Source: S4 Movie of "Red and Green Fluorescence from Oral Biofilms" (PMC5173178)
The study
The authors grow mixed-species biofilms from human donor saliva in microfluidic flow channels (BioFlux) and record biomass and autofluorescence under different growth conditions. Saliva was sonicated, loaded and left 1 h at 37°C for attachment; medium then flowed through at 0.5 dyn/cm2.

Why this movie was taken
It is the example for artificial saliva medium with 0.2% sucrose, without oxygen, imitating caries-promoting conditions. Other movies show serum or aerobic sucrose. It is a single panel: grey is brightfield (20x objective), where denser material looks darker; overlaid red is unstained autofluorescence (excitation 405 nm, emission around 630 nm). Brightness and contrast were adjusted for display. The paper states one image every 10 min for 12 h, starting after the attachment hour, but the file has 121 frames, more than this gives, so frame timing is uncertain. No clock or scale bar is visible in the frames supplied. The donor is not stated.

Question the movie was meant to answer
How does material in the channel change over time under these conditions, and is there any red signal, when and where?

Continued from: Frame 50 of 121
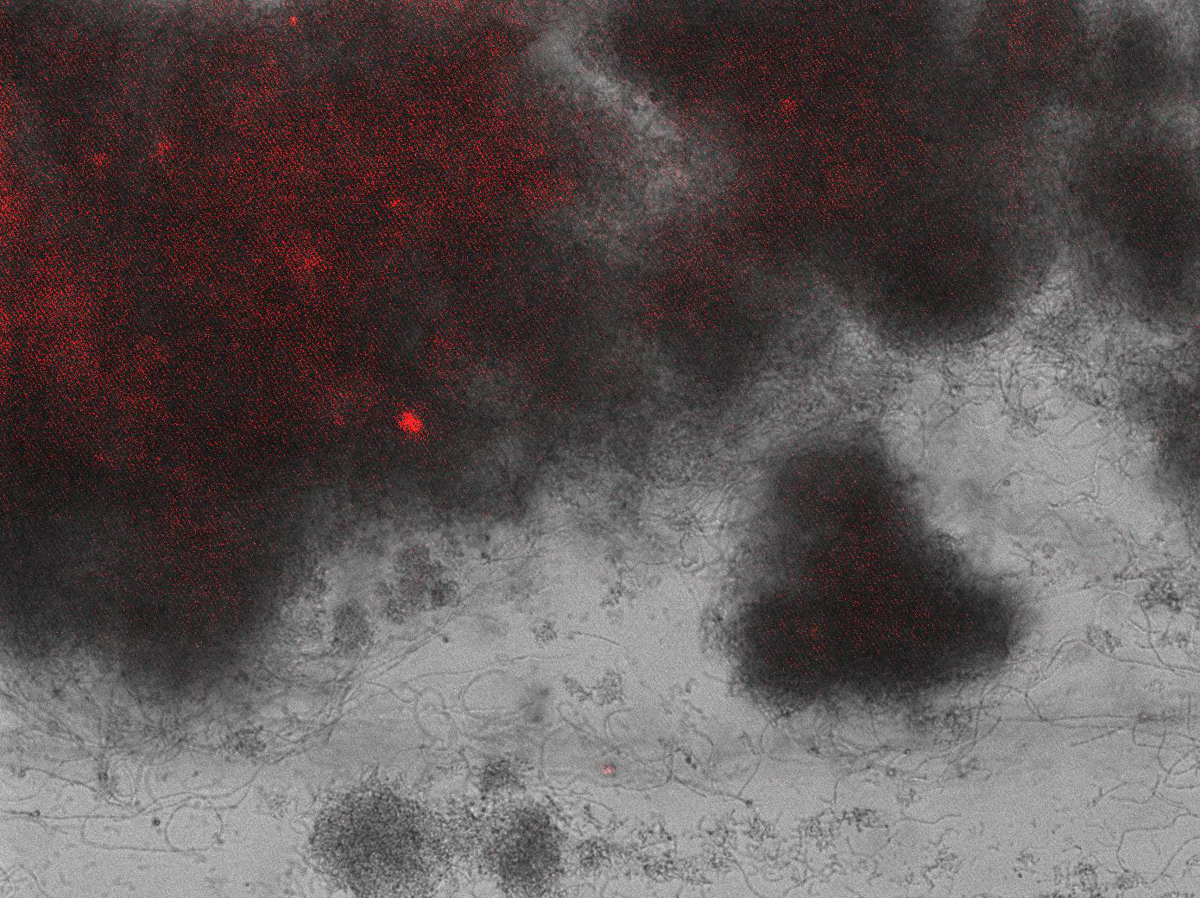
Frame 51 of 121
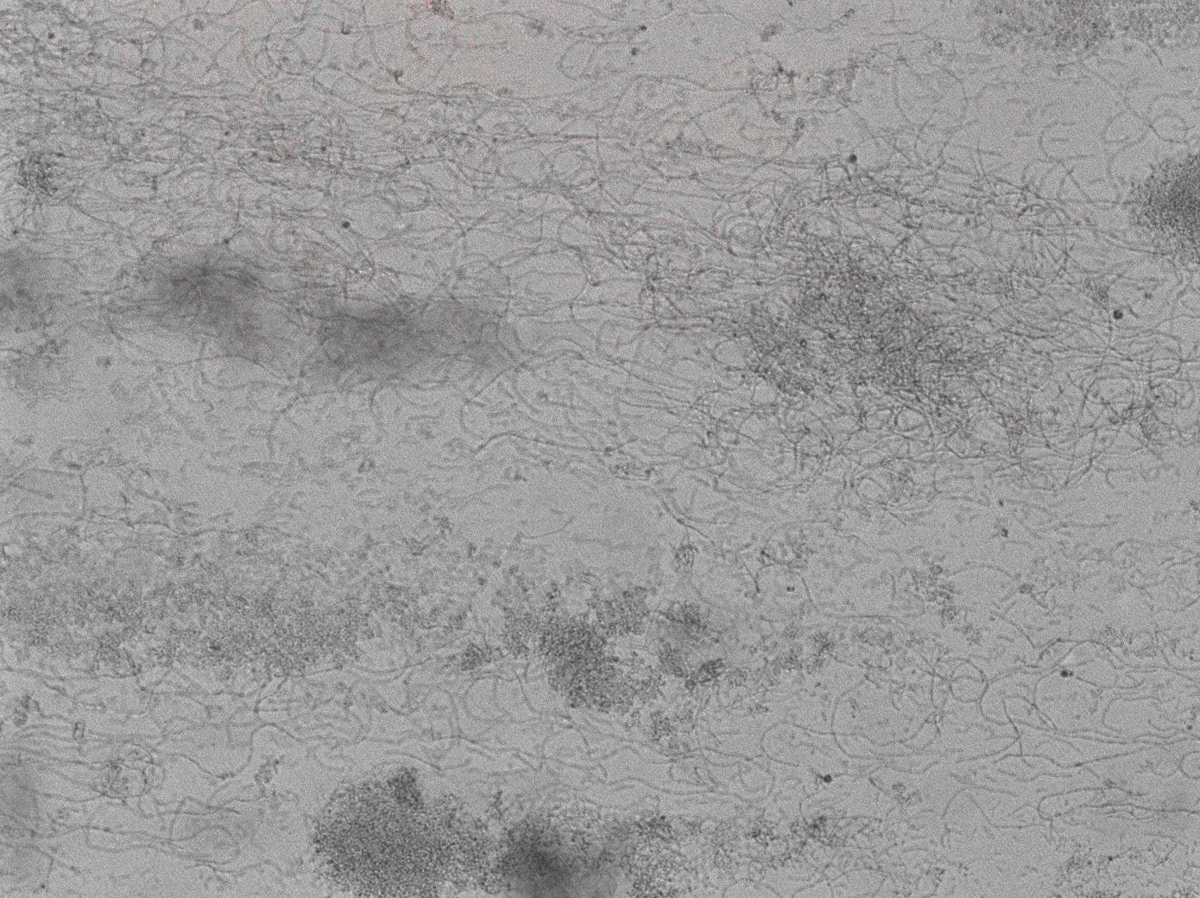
The community has lost nearly all its bulky biofilm in one interval: the great mass and the separate clump are both gone, so the lodging I described was only temporary. Growth had probably enlarged bodies that were held by few attachments; as they obstructed the channel, drag and pressure would have risen until they tore free. A flow disturbance could have done the same.

Failure was selective. The lower wall colony kept its place but is paler and broader, so it was probably stripped and flattened as the masses left. A filament mesh and granular patches now occupy wall the mass had covered, either left behind or already growing beneath it. The granular colony in the formerly open middle cannot have grown that fast, so it was probably deposited by passing material. Blurred clumps probably sit above the wall.

The red autofluorescence left with the mass, including its bright foci. What remains is a small red patch on a granular clump at the upper margin, within the faint background haze near the upper mesh. The surviving wall colonies lack clear signal, which supports the fluorophore residing mainly in the mature, transported biofilm.

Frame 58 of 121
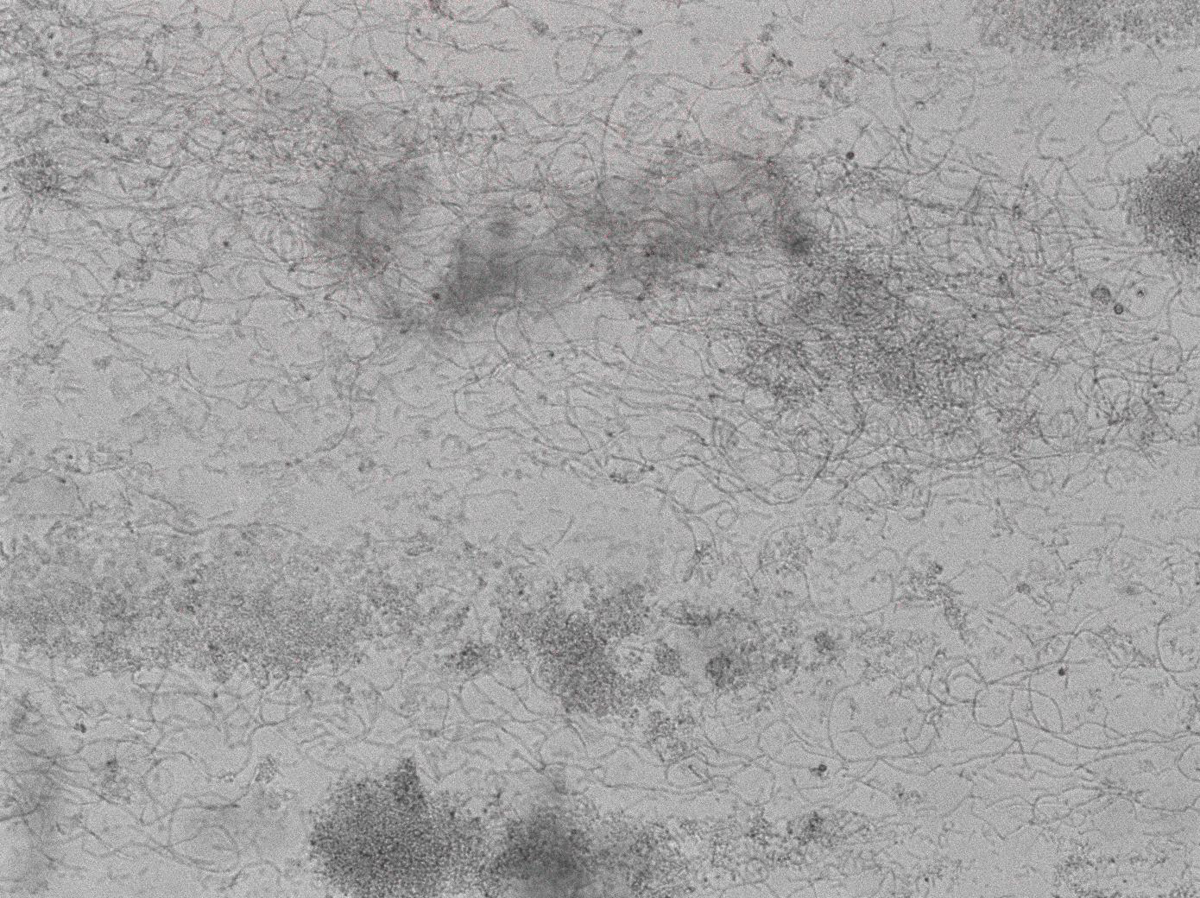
The community takes in one more load of loose biofilm, then nearly stops changing. Within the first short interval the blurred clumps over the upper mesh gave way to a larger, arched band whose far end meets the granular tangle downstream. The clumps may have drifted there and joined other material, or been replaced; either way, this is capture, since division could not build it so fast. A small fragment beside the middle colony also shifted then.

Afterwards the band settles slightly and holds its shape, and by about frame 56 filaments keep their loops from frame to frame instead of rearranging. Entanglement probably secures them, although weaker flow could look the same. The upstream lower colony regained much of the density it had just lost and then levelled off, while the middle and downstream lower colonies hardly changed. Growth had been doubling that colony about every three frames earlier, so more than transport seems to be slowing.

The band carries faint, patchy red speckle that fluctuates without building up, so it gives no sign of fluorophore accumulating in place. Most wall colonies still lack clear autofluorescence.

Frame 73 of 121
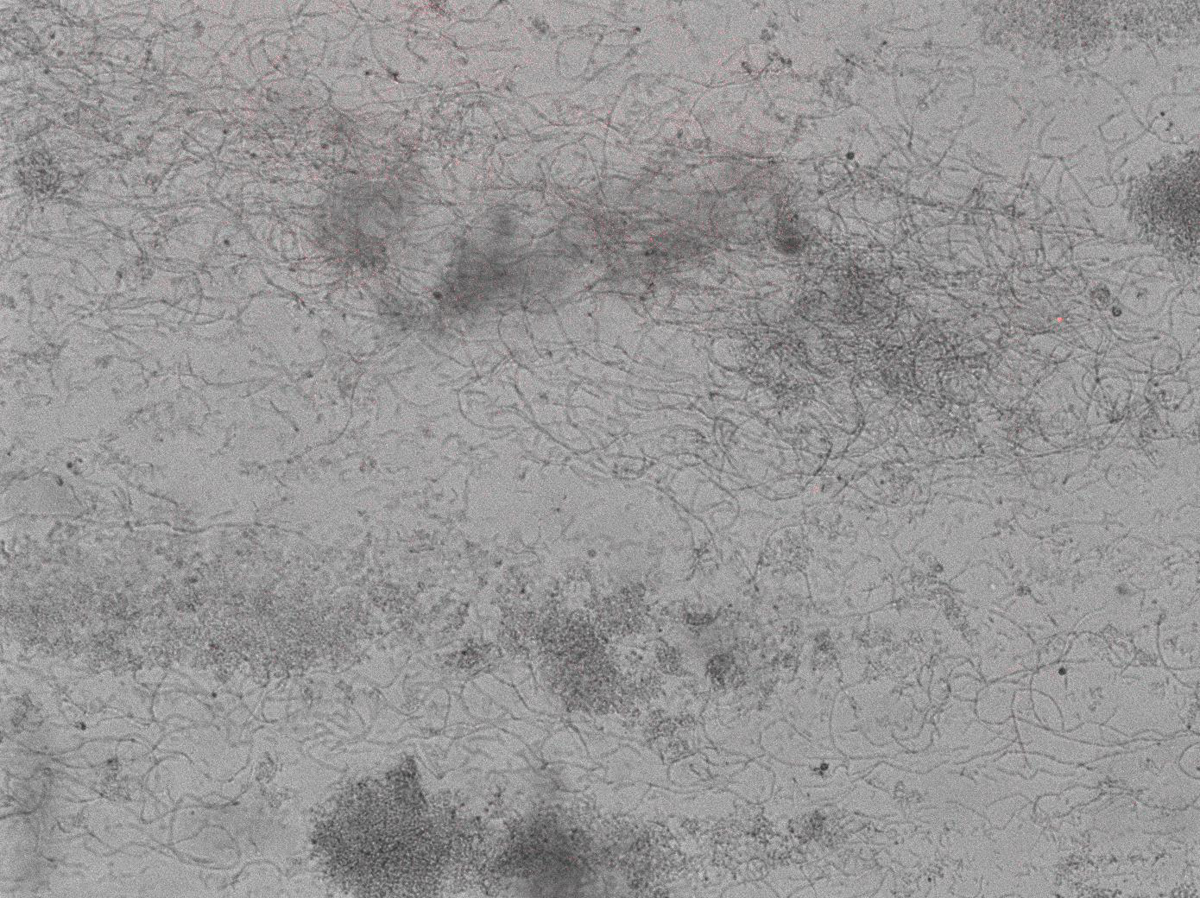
The community is at a near standstill: it neither grows, sheds nor captures appreciable biomass. The arched band, the middle and lower wall colonies and even fine filament loops keep their outlines; the band and mesh shift only slightly, and small specks come and go. Single intervals earlier rearranged the whole network, so entanglement alone seems a weaker explanation than I suggested. Flow has probably slackened, perhaps because sloughed biofilm is blocking the channel or because the supply of medium has fallen. Stagnation could also starve the cells or let acid from sucrose fermentation build up, slowing division, but neither flow nor pH is reported here.

The band and upper mesh carry faint red speckle that rises and falls, looking slightly stronger at the end. It also lies over open wall between filaments, so it does not establish porphyrin build-up. Two discrete red foci appear at the end, one in the downstream mesh and one beside a dark speck just below it, too abruptly for gradual accumulation; they are probably newly arrived particles. Averaged over these frames, the middle and downstream lower colonies carry a trace of red above bare wall, too weak to see in any one frame.

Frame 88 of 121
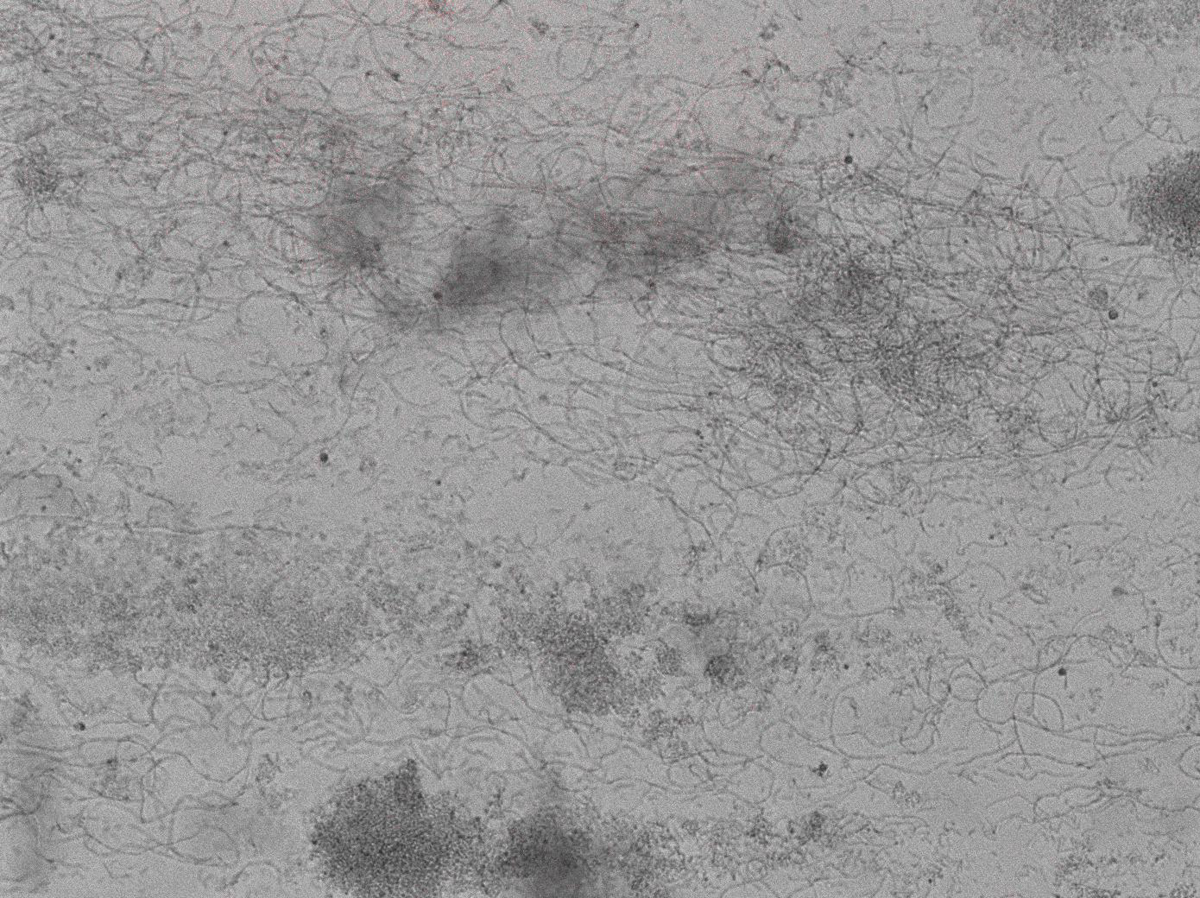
The community stays at its standstill, and its loose particles now show that flow has almost ceased. One dark speck stays in view throughout, wandering from below the downstream tangle to below the band, at first back and forth and later more steadily. It covers less than half the field in fifteen frames, and its net course is opposite to that of the earlier masses. Channel flow strong enough to tear biofilm away would have swept it out between frames. Forward flow has therefore probably stopped, leaving a weak backward drift, as could happen if medium ran out or the channel clogged.

This explains why the arched band and filament loops keep their outlines, with only slight shifts: little drag acts on them. Growth is slow but not absent, since the upstream lower colony darkens slightly without spreading while the middle colony stays the same. Scarce nutrients or trapped acid could explain the slowness, but neither is measured.

Autofluorescence does not build up: the faint red speckle over the band and upper mesh rises and falls and ends no stronger than it began. The drifting speck itself is red-fluorescent in several frames, so red particles still move through without joining the wall colonies. The focus in the downstream mesh is gone by the end, so it was only briefly held.

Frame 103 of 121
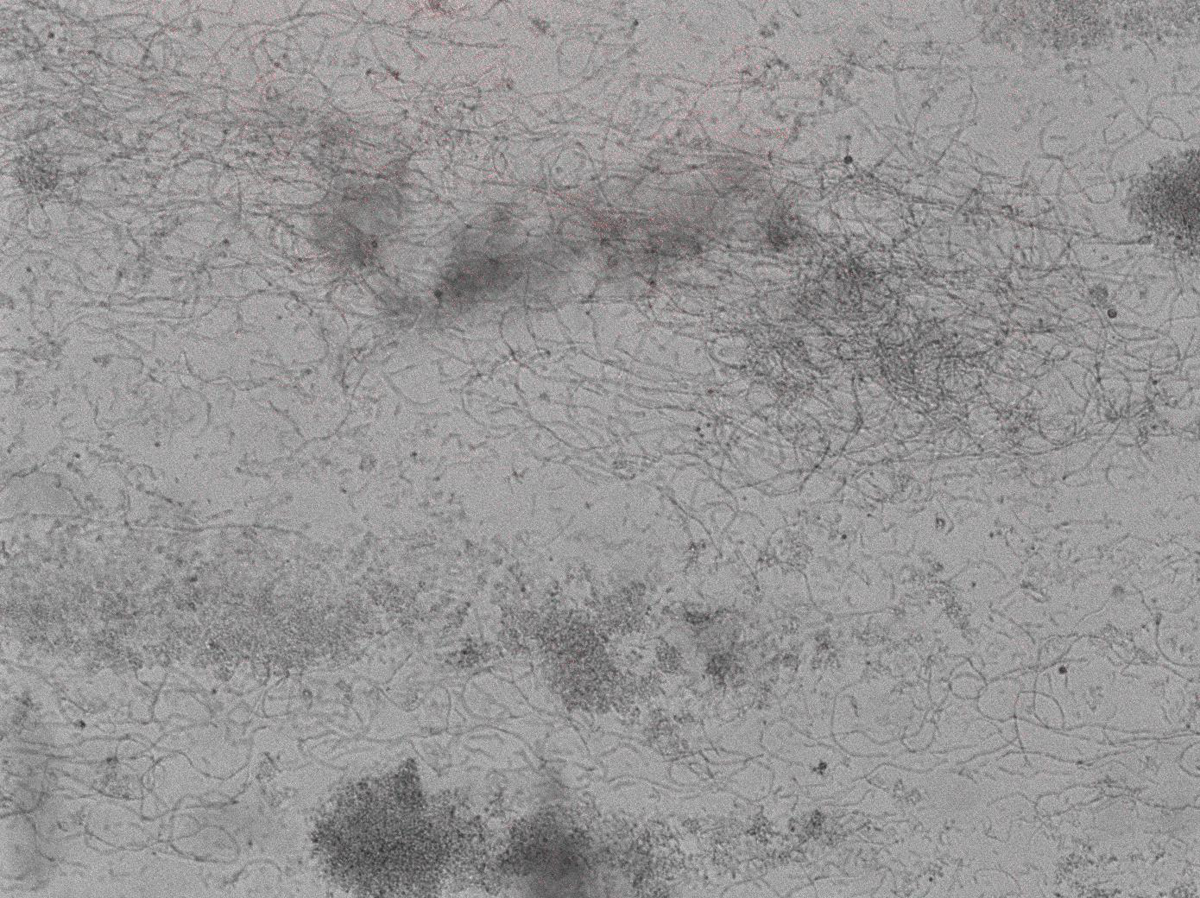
The community still neither sheds nor captures biomass that I can resolve, and the arched band and filament loops keep nearly the same course. The drifting speck continues slowly against the earlier flow and reaches the upstream side by about frame 96. Loose material therefore moves by weak drift, far too gently to rearrange the mesh, which fits flow having nearly stopped.

Growth is almost arrested as well. The individual filament loops neither lengthen nor buckle, as the isolated filament did earlier. The upstream lower colony darkens by a few percent more without spreading, so a little division or matrix production probably continues there. Its density earlier doubled in about three frames, so at even spacing its growth has slowed greatly. Lack of fresh medium, with acid trapped around the cells, is a plausible cause, but neither is measured.

Autofluorescence again fluctuates without a steady rise. Speckle over the downstream part of the band strengthens, fades and is stronger again at the end, but also rises over nearby open wall, so it does not show porphyrin accumulation. The small red patch on the clump at the upper margin persists without clearly growing, probably a held fluorescent particle or clump. The lower wall colonies still lack clear signal in single frames.

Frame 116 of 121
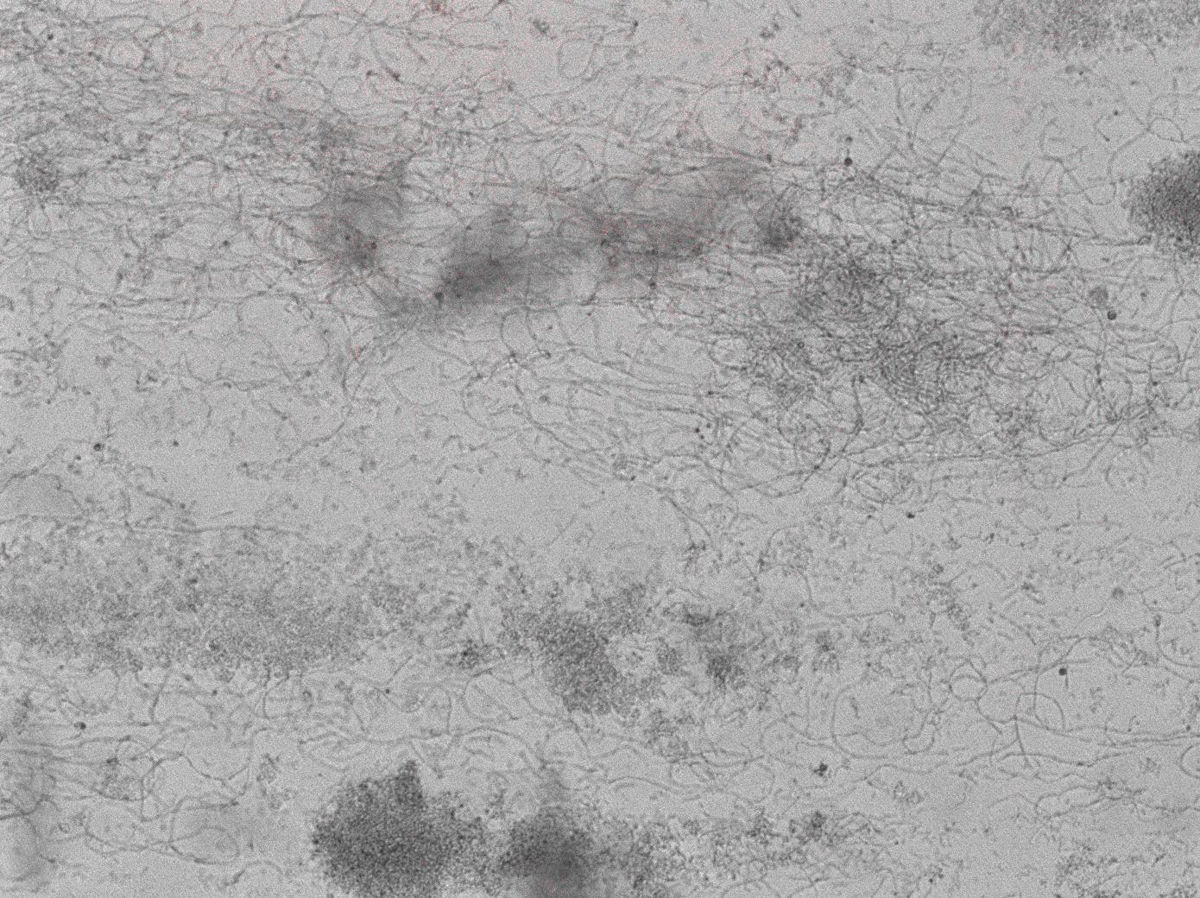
The community remains nearly arrested: it neither sheds nor captures biomass, and the filament loops follow the same courses, shifting even less than before. The wall colonies keep their margins, but the upstream lower one darkens slightly further, so slow thickening goes on there. The paler final frame lightens bare wall too, so it does not mean biomass was lost. A loose speck appears to drift across most of the field toward the upstream side in about eight frames, and another comes to rest beside upstream filaments. Such slow backward drift again fits the absence of driven flow.

The arrest now spans nearly half the movie. If the frames divide 12 h evenly, that is close to 6 h, in which well-fed oral streptococci in other cultures would divide several times. The colony's own earlier pace says the same without a clock. Division has therefore nearly stopped, unless frame spacing changed, perhaps through poor nutrient delivery or acid once flow failed.

Red speckle over the downstream band fluctuates and ends slightly weaker, again giving no evidence of porphyrin build-up. The small red patch at the upper margin persists without enlarging, consistent with a held particle or clump. The lower colonies still lack clear autofluorescence in single frames.

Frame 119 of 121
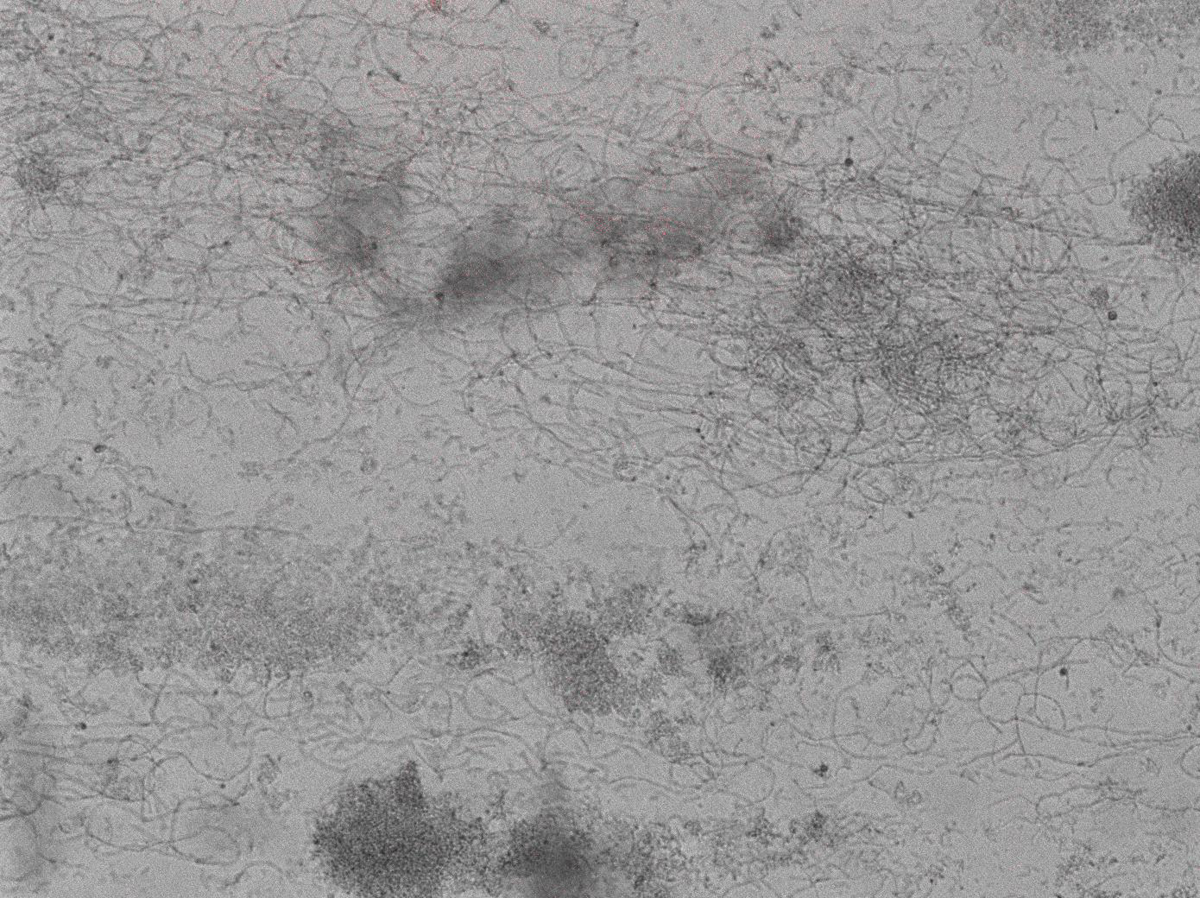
The community stays arrested, with no growth, shedding or capture that I can resolve. The lower wall colonies keep their margins, the arched band keeps its density pattern, and individual filaments below it follow the same loops and crossings. A few specks still come and go over open wall, so whatever holds the biofilm in place, some suspended material remains mobile. The darker final frame darkens bare wall too, so it does not mean the biofilm thickened.

Red speckle over the downstream band looks somewhat stronger at the end, but it also rises among the filaments above and stays within the earlier range of flicker, so it is not evidence of porphyrin build-up. The small patch at the upper margin persists, still consistent with a held fluorescent particle or clump, while the lower colonies lack clear signal. The strongest autofluorescence in this movie therefore remains that of the transported mass, now long gone, rather than of these surviving wall colonies.

